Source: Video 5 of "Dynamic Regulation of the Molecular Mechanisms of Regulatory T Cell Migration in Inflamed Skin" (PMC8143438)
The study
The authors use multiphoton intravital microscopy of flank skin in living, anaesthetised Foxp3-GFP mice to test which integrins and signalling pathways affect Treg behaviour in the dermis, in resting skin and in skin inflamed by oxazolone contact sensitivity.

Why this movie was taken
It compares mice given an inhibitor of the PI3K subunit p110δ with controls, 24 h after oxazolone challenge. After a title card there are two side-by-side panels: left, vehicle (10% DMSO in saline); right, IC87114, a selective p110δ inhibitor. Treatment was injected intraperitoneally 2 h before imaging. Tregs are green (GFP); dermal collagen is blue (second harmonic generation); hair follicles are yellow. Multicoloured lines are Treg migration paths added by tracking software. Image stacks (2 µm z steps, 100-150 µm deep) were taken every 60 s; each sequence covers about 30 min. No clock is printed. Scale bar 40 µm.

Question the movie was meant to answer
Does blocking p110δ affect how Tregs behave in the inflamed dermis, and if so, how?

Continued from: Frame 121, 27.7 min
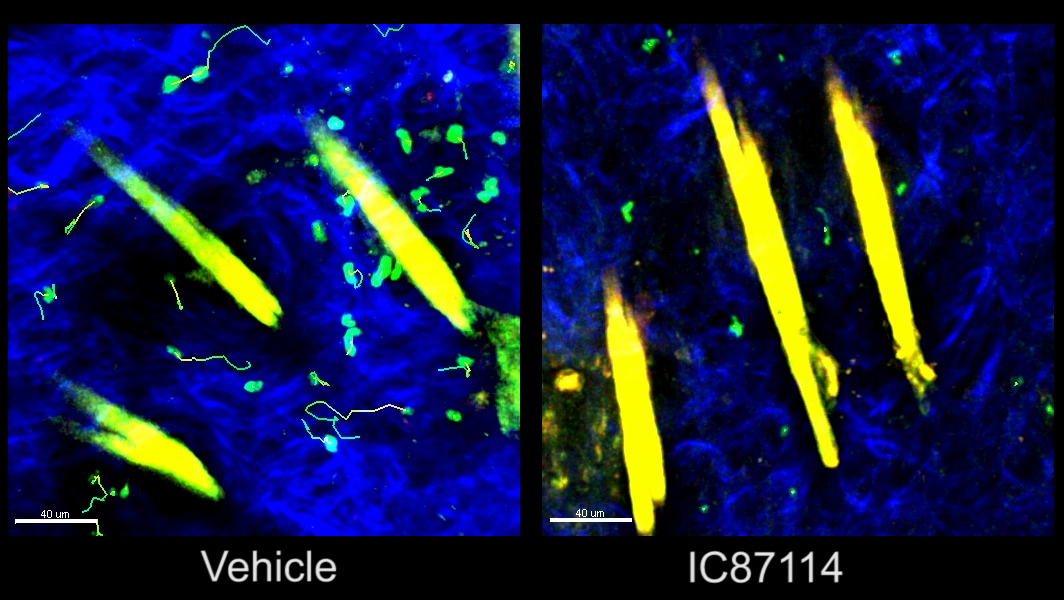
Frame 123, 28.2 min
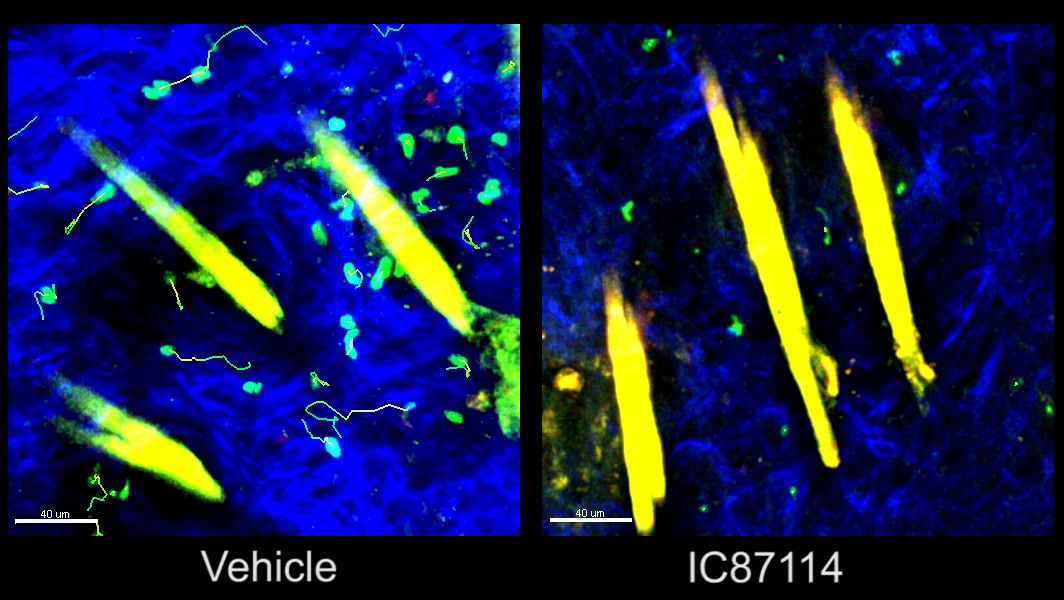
Vehicle-treated Tregs continue crawling out of step with each other: some advance while others slow or only reshape. A Treg in the collagen beyond the follicles advances about 7 µm and stretches, leaving its neighbour behind. The elongated Treg that doubled back gains about 5 µm and rounds up against a follicle, fitting an extend-then-contract step. The Treg persistently leaving the follicle tip manages only about 4 µm. Near the gland-like tissue, another Treg elongates and shifts a similar distance.

The small, fast cell on the long path slows to about 2 µm, as if pausing or reorienting. The Treg below the stacked pair mostly lengthens, and the pair itself reshapes without travelling far. The oldest ends of several paths have vanished, so they seem to show only recent movement, and their lengths should not be read as total distance.

IC87114-treated Tregs, including the curved cell, still hold position, and the oval Treg keeps its new bent shape. That supports reduced crawling under p110δ blockade, without excluding a less motile starting population.

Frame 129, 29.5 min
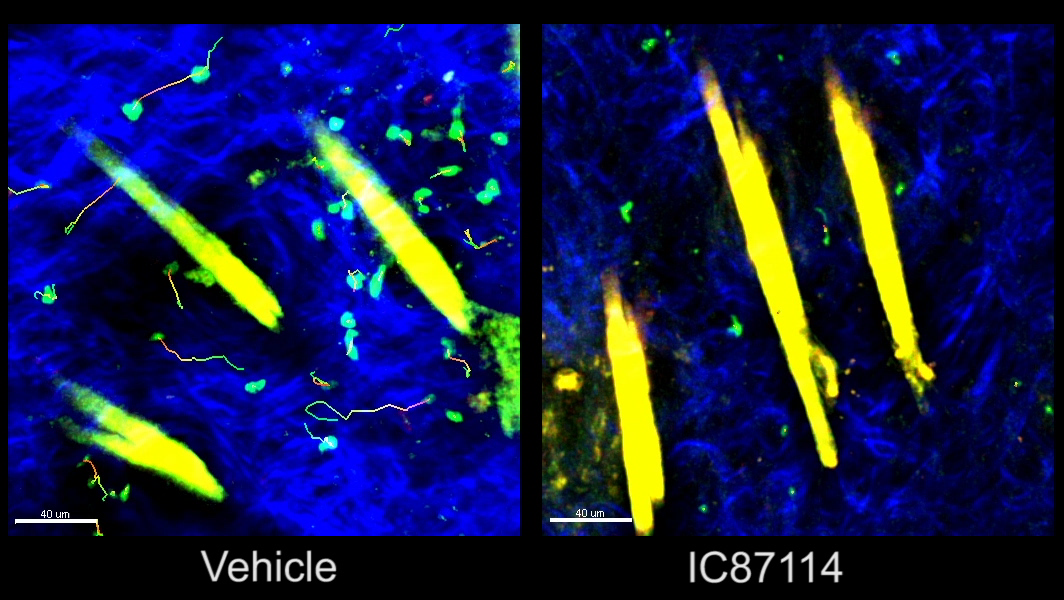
Vehicle-treated Tregs resume or sustain crawling. The Treg in the collagen beyond the follicles, stretched last time, advances about 15 µm in 3 min, fastest at first, and rounds up, as if its rear were pulled in by myosin after the front gripped; its neighbour stays put, so the tissue did not carry it. The small, fast cell covers about 10 µm and elongates, so its earlier slowing was a pause. The Treg leaving the follicle tip bends onto a new heading for about 8 µm, and the one beside the gland-like tissue crawls a similar distance away from it. The Treg that rounded up against a follicle disappears; the follicle's bright signal may hide it, so this need not be departure.

The stacked pair only reshapes, and a nearby clustered Treg lengthens and then shortens with little net progress, so protrusion alone does not ensure travel.

IC87114-treated Tregs, including the curved cell, show no stepping, and the bent oval Treg holds its shape. This fits p110δ activity supporting the conversion of shape change into travel, directly or through other leukocytes.

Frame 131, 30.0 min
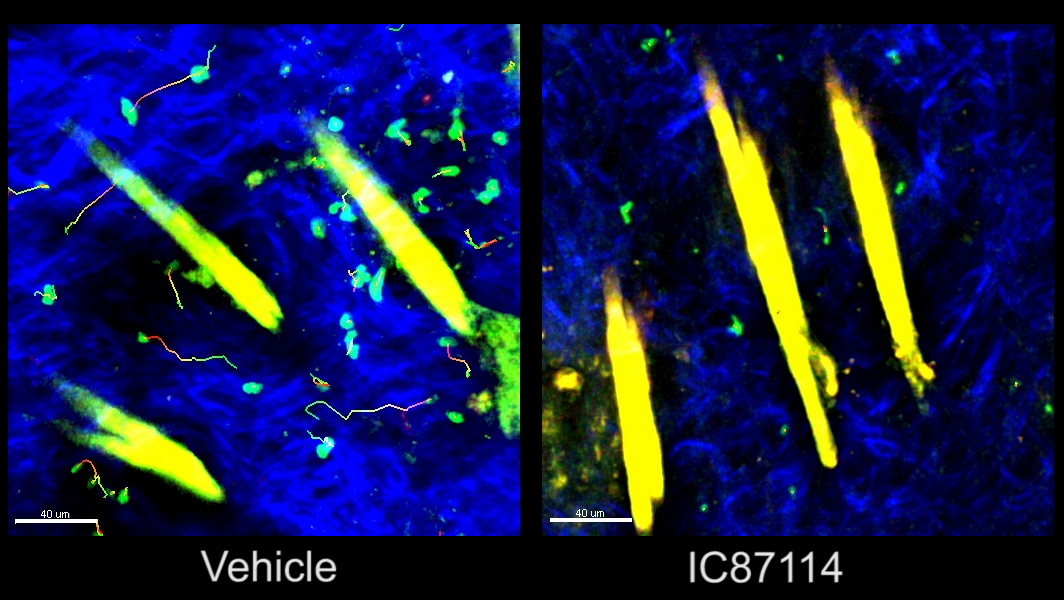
Vehicle-treated Tregs keep swapping between travel and reshaping, so crawling here comes in bursts set cell by cell. The Treg that left the follicle tip holds its new heading for about 8 µm more, a persistent front, and one beside the lowest follicle advances roughly 6 µm. In contrast, the Treg that advanced 15 µm through the collagen nearly stops and stretches across its path, probably testing new fronts. The small, fast cell also pauses after its latest run.

In the cluster, a compact Treg pushes out several lobes and its centre shifts only 3-4 µm, as expected if protrusions compete before one wins. The Treg below the stacked pair, near the long path, lengthens and swings its axis, and the one beside the gland-like tissue flattens crosswise after a small step, so both may be reorienting.

IC87114-treated Tregs show no such bursts. Their outlines hardly change in this last minute, though the oval Treg remains bent from its earlier slow reshaping. Loss of travel with some shape change left fits a p110δ contribution to productive crawling, with low starting motility the main alternative.

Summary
Tregs crawl through dermal collagen by extending an actin-driven front and then drawing up the rear, a mechanism known from other T-cell work. Title cards precede the tissue, and each new image is one 60 s stack, so the labels from 16.6 to 30.0 min span about 29 min of imaging. At 16.6-17.5 min, vehicle-treated Tregs are concentrated beside one follicle, and the first few move. By 21.2 min more are travelling, including one leaving a follicle tip that ends about 60 µm away, while others only change shape. Through 24.5-27.7 min they pause, turn and reverse independently, and by 30.0 min one Treg beyond the follicles has made a long run through collagen. Others stay put throughout, so motile and stationary Tregs share the same inflamed dermis. The paths show only recent movement, and faint stretches of the longest may join different cells. IC87114-treated Tregs, few and mostly small from the outset, keep their places from 16.6 to 30.0 min, although one slowly lengthens and bends. This fits p110δ signalling supporting crawling, although the movie shows neither PIP3 nor actin.

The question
Partly. Blocking p110δ appears to reduce Treg migration strongly in inflamed dermis. Vehicle-treated Tregs draw many long, turning paths at 21.2, 27.7 and 30.0 min, whereas the largest IC87114-treated Tregs shift no more than about 1.5 µm in 29 min and several carry only tiny paths. By a rough overlap count, 8 of 12 GFP-positive bodies under inhibitor fill the same spot throughout, against 6 of 28 under vehicle; in the companion movie with isotype antibody at 24 h it is 5 of 22. Shape change is slower but not lost. The contrast is clear, but its cause is not secure: there is one field per treatment, no pre-treatment imaging, and far fewer and smaller Tregs under inhibitor. The companion field of uninflamed skin also holds few, small, nearly static Tregs, so a weakly inflamed patch could look the same. Low starting motility, or an effect through other leukocytes, remains possible. One field cannot give population speeds or motile fractions, or show whether suppressive function changes.

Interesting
First, vehicle-treated Tregs divide into travellers and residents: one Treg between the follicles and another above them stay within about 1-2 µm of their place from 16.6 to 30.0 min while others pass, one of them after brief contact. They could differ in origin, antigen contact or adhesion. I am confident of the difference, not its cause. Photoconverting skin Tregs before challenge, with labelled antigen-presenting cells, would test this.

Second, many clustered Tregs beside one follicle reshape with little net travel, suggesting local retention. Close by, the lower Treg of a stacked pair shifts its mass up and down roughly every 6 min without leaving. Confidence is moderate for retention, because this is one follicle, and low for the rhythm, which rests on one cell. Mapping motility against distance from many follicles, then blocking candidate chemokines or integrins, would test it; Cxcr4-Cxcl12, which helps Tregs accumulate in follicles (PMC12871648), is one candidate.

Third, one IC87114-treated oval Treg draws out from about 9 to 12 µm and bends into a boomerang between about 22 and 28 min while its centre stays put, hinting that the inhibitor uncouples reshaping from travel rather than abolishing protrusion. Confidence is low: it is one clear case, small or dim cells hide shape changes, and some still bodies could be autofluorescent or damaged. Imaging the same field before and after drug, with an F-actin reporter and Treg-specific p110δ inactivation, would separate direct from indirect effects.

